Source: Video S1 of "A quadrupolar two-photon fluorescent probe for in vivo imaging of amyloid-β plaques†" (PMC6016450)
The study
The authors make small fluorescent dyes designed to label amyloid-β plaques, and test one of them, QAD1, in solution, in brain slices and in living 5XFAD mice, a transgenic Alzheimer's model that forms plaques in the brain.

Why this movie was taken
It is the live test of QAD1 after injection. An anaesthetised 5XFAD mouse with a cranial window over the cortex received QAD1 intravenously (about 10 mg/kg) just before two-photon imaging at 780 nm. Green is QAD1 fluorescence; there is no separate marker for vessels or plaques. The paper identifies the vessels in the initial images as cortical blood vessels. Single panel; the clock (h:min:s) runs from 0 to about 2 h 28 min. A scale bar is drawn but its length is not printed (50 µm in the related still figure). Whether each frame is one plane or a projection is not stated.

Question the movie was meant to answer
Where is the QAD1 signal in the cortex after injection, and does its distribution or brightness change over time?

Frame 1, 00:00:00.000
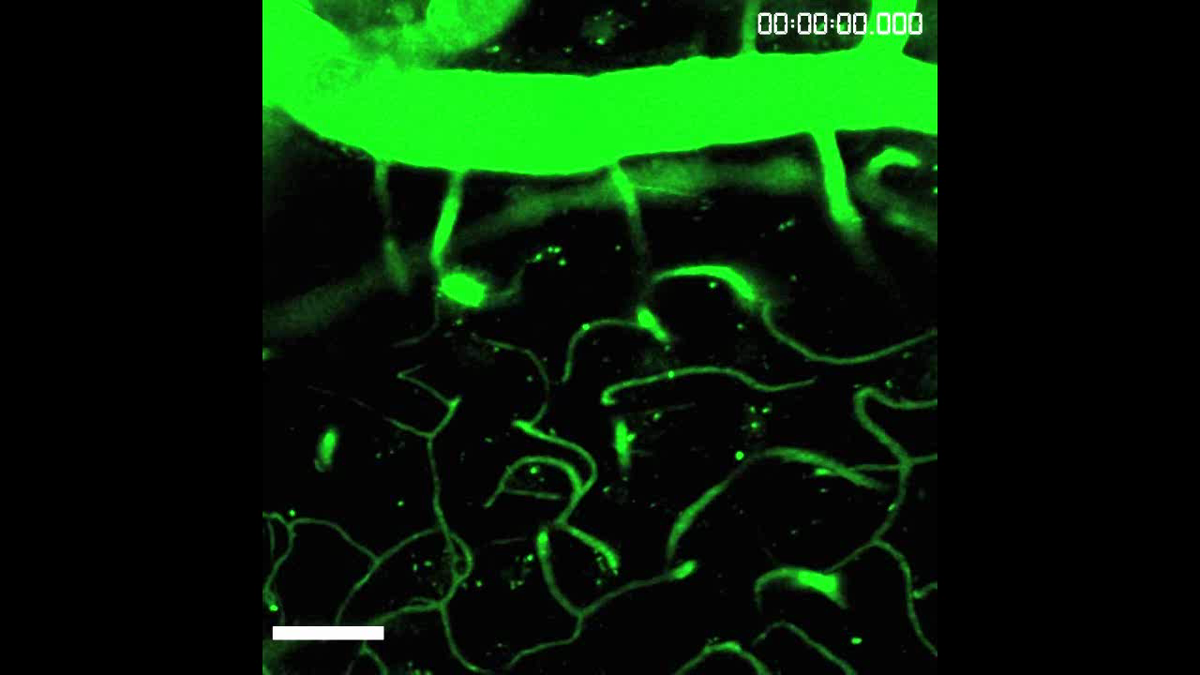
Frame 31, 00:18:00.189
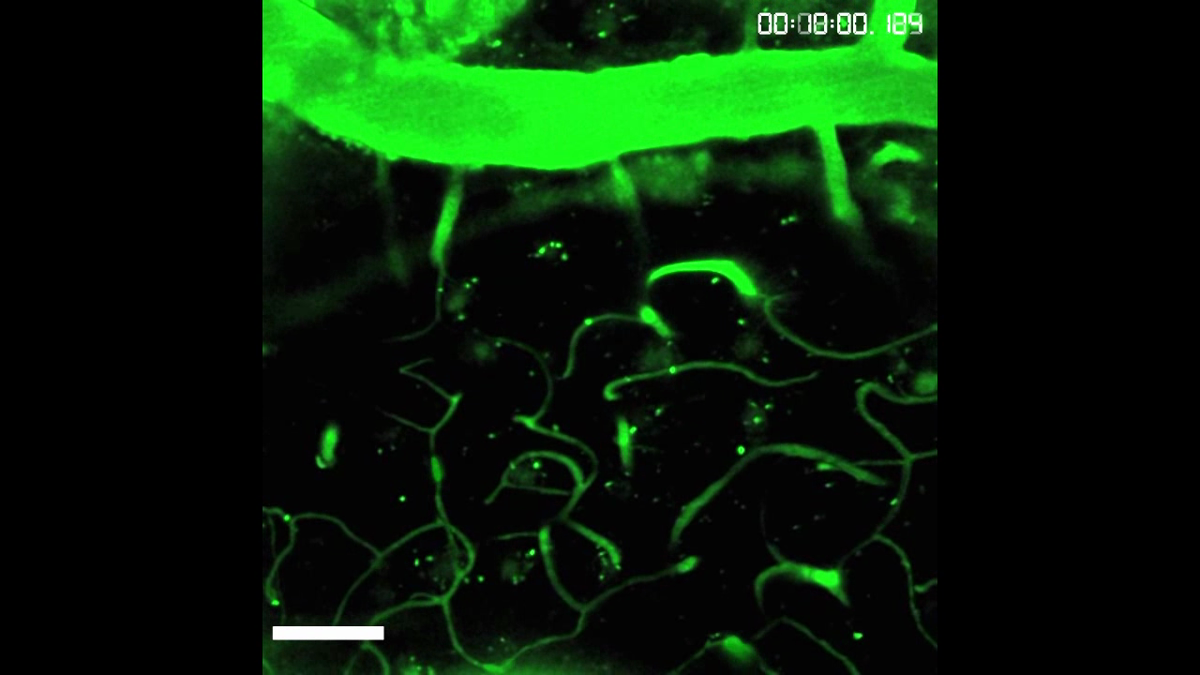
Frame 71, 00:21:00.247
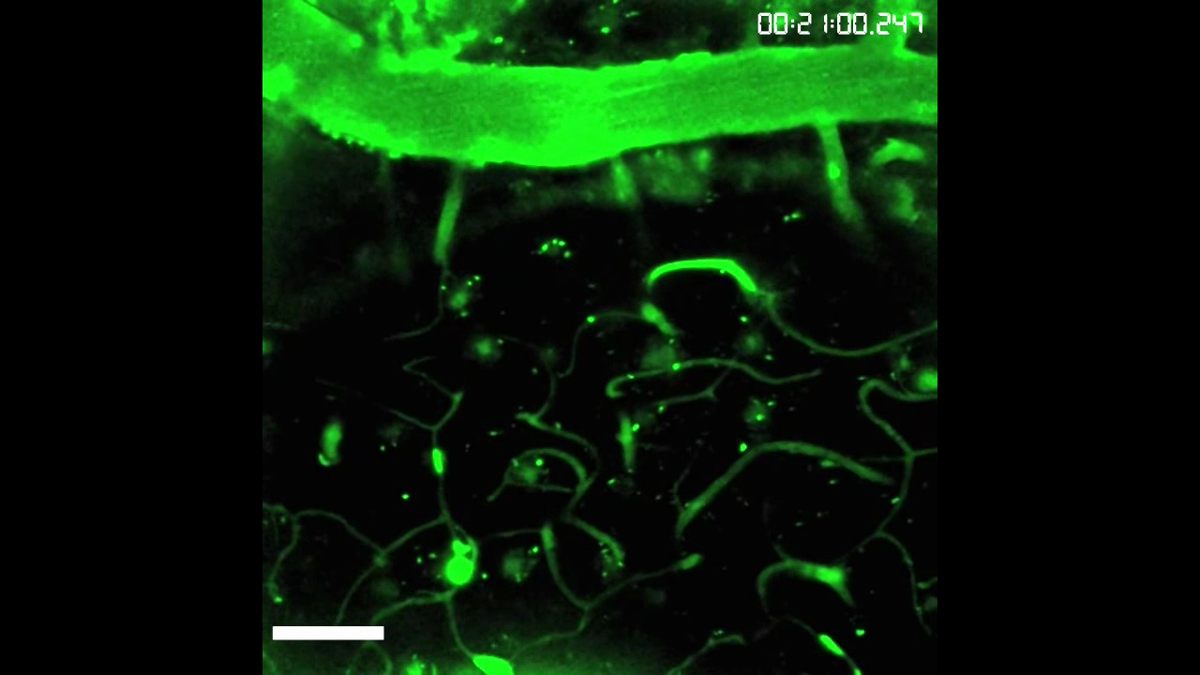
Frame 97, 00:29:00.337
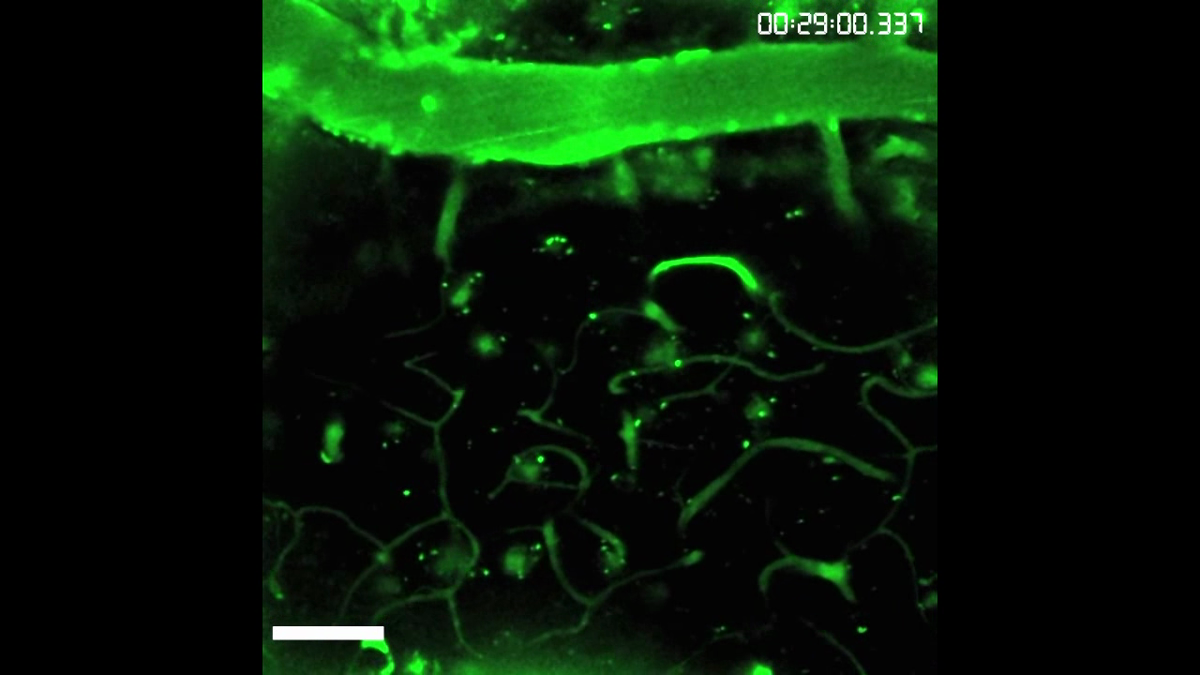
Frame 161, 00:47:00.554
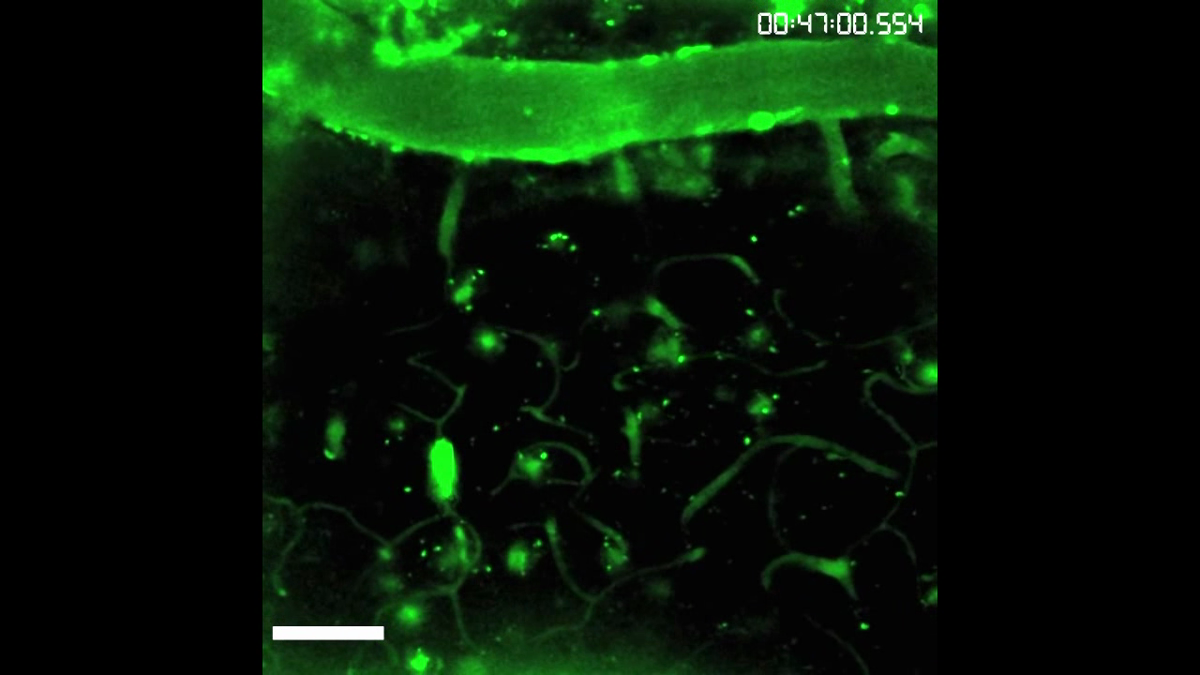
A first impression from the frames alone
Large dye-rich bodies lodge beside places that hold, or later reveal, a fixed plaque-like or cell-like body. Seen: the saturated body under the left side branch in frame 1 is gone by frame 15, and a fixed body flanked by puncta emerges in the same place and becomes one of the brightest. The body lodged at the lower-left junction near 21-28 min sits beside a soft body with puncta. The long-lodged body after 2 h 05 sits next to a soft body on the same capillary. The notes treated these as separate events. Inference: leukocytes may arrest preferentially where amyloid, perivascular cells or a local narrowing touch the capillary, or a lodged cell may leave dye behind. Fixed bodies are common here and the 47 min body has no obvious fixed neighbour, so chance is a serious alternative. In frame 1 the saturated body could also hide a fixed body already there.

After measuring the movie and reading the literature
Lodged bright bodies not clearly tied to plaques
In one Alzheimer's-model mouse, large bright bodies pass through or stop in brain capillaries, but only 4 of 17 such events were close to a fixed plaque-like spot, no more than chance clearly allows, and one body that came and went within about 20 minutes carries a plaque arrow in the paper's figure.

The claim cannot be tested properly here: there is no leukocyte label, independent plaque label, wild-type mouse or second time-lapse. What can be measured in this one field does not establish it.

The bright objects are real. At the lower-left junction one stays about 7 min, and in the capillary loop another stays about 20 min, in 22 consecutive one-minute images. Both lie beside a soft fixed body that was visible beforehand. The third named object, below the side branch, is in the first image only and gone by frame 4, so it is not shown to lodge; a faint soft body with puncta is already visible there at frames 4-6. So 2 of 3 named sites are lodging beside a neighbour.

Fixed bodies are common, so all events count. Only 4 of 17 lay within 15 um of one. Against random capillary points the full set gives p=0.33-0.67 across body lists, and dwell time does not follow distance (p=0.33). The most visited capillary, which also held the large 47 min object, is away from soft bodies with most lists. Some results point the other way: the three chosen sites give p=0.01-0.13, the four largest objects 0.02-0.13 and the two longest stays 0.04-0.40. These groups were picked after the fact and vary with the body list. The test would miss a half-near pattern in 18-45% of runs, so a mild preference, or one limited to long stays, remains open.

A deposit of dye is not seen. At the two sites with before-and-after data the soft body's gain ranks 11 and 4 of 17. The frame-1 site had the largest early rise of 17 (73 against 71 for the next), but has no baseline, so it is uninformative.

A by-product is firmer. The text says the white arrows in Fig. 6 mark plaques; 1 of 5 arrows in Fig. 6d points to the loop object. There the signal is 3-4 grey levels at every earlier sampled time, 219-253 while lodged, then 4. From frame 350 on it varies 90-fold, against 1.1 to 1.3-fold at the other four arrowed bodies. It behaves as a transient object, not a fixed plaque. The matching of figure to movie is by position, shape and neighbours. The authors' kinetics use a different, fixed body (Fig. S11), so that curve is unaffected.

Seen: objects, times, distances. Untested: what the objects are and why they stop. Leukocyte blocks near pericytes, and neutrophil adhesion near amyloid, are already published.

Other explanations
(1) Preferential or longer arrest where amyloid, pericytes or narrowing touch the capillary: about 20%. For: 2 of 2 longest stays; four-largest p=0.02-0.13; related literature. Against: 13 of 17 events are not near, dwell-distance p=0.33. Cause untested: no pericyte or cell marker.
(2) Lodged body leaves dye that makes the fixed body: about 2-3%. Against: at 2 of 2 testable sites the soft body was there first, with gains of rank 11 and 4 of 17. Site 1 cannot be tested before and after; its early rise was the largest of 17 by a small margin.
(3) The frame-1 body hides an already present soft body: likely (visible by frames 4-6), but it says nothing about arrest.
(4) Dye clumps rather than cells: open. Buffer solubility about 4 uM. The slow creep at the vertical capillary suits a cell but does not prove it.
(5) Encoding or display artefact: excluded for sites 2 and 3, which span 8 and 22 one-minute images; saturation and halo still enlarge the outlines.

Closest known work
Nearest opened: PMC11537984. Same: transient capillary blocks in AD mice tested against random position. Differs: 119 blocks, cell markers, distance to pericyte somata (closer than random), perfusion deficits near plaques. 
PMC4753285 (opened), review: neutrophil adhesion and extravasation in 5xFAD mice near vascular amyloid or plaque-rich areas; monocytes crawl on amyloid-positive veins. Same strain and idea; differs by labelled cells. 
PMC7455035 (opened, keyword passages): stalls in APP/PS1; no plaque-distance test in those passages. 
PMC6508667: not available, known only as a citation. PMC7303150, PMC11710454: abstracts only. 
Left as new: nothing about arrest. Only the source-specific point that 1 of 5 plaque arrows in Fig. 6d marks a transient object.

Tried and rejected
Counting frames as independent (blended images). A check failed at the scale-bar row and was rerun as; early entries there are vessel wash-out and drift, so events were chosen by eye from a montage, unblinded. First blob list mixed puncta and vessels, replaced by hand and automatic lists. Sixteen detections were regrouped to 17 events after merging the creeping object and separating repeat visits. Objects lodged for only part of a minute, and blurred ones off the mapped capillaries at lower left, were not fully counted. Exact movie frame for Fig. 6d not settled; identity rests on position, shape and neighbours. Searches for dye precipitates and dye-labelled leukocytes gave no direct match.

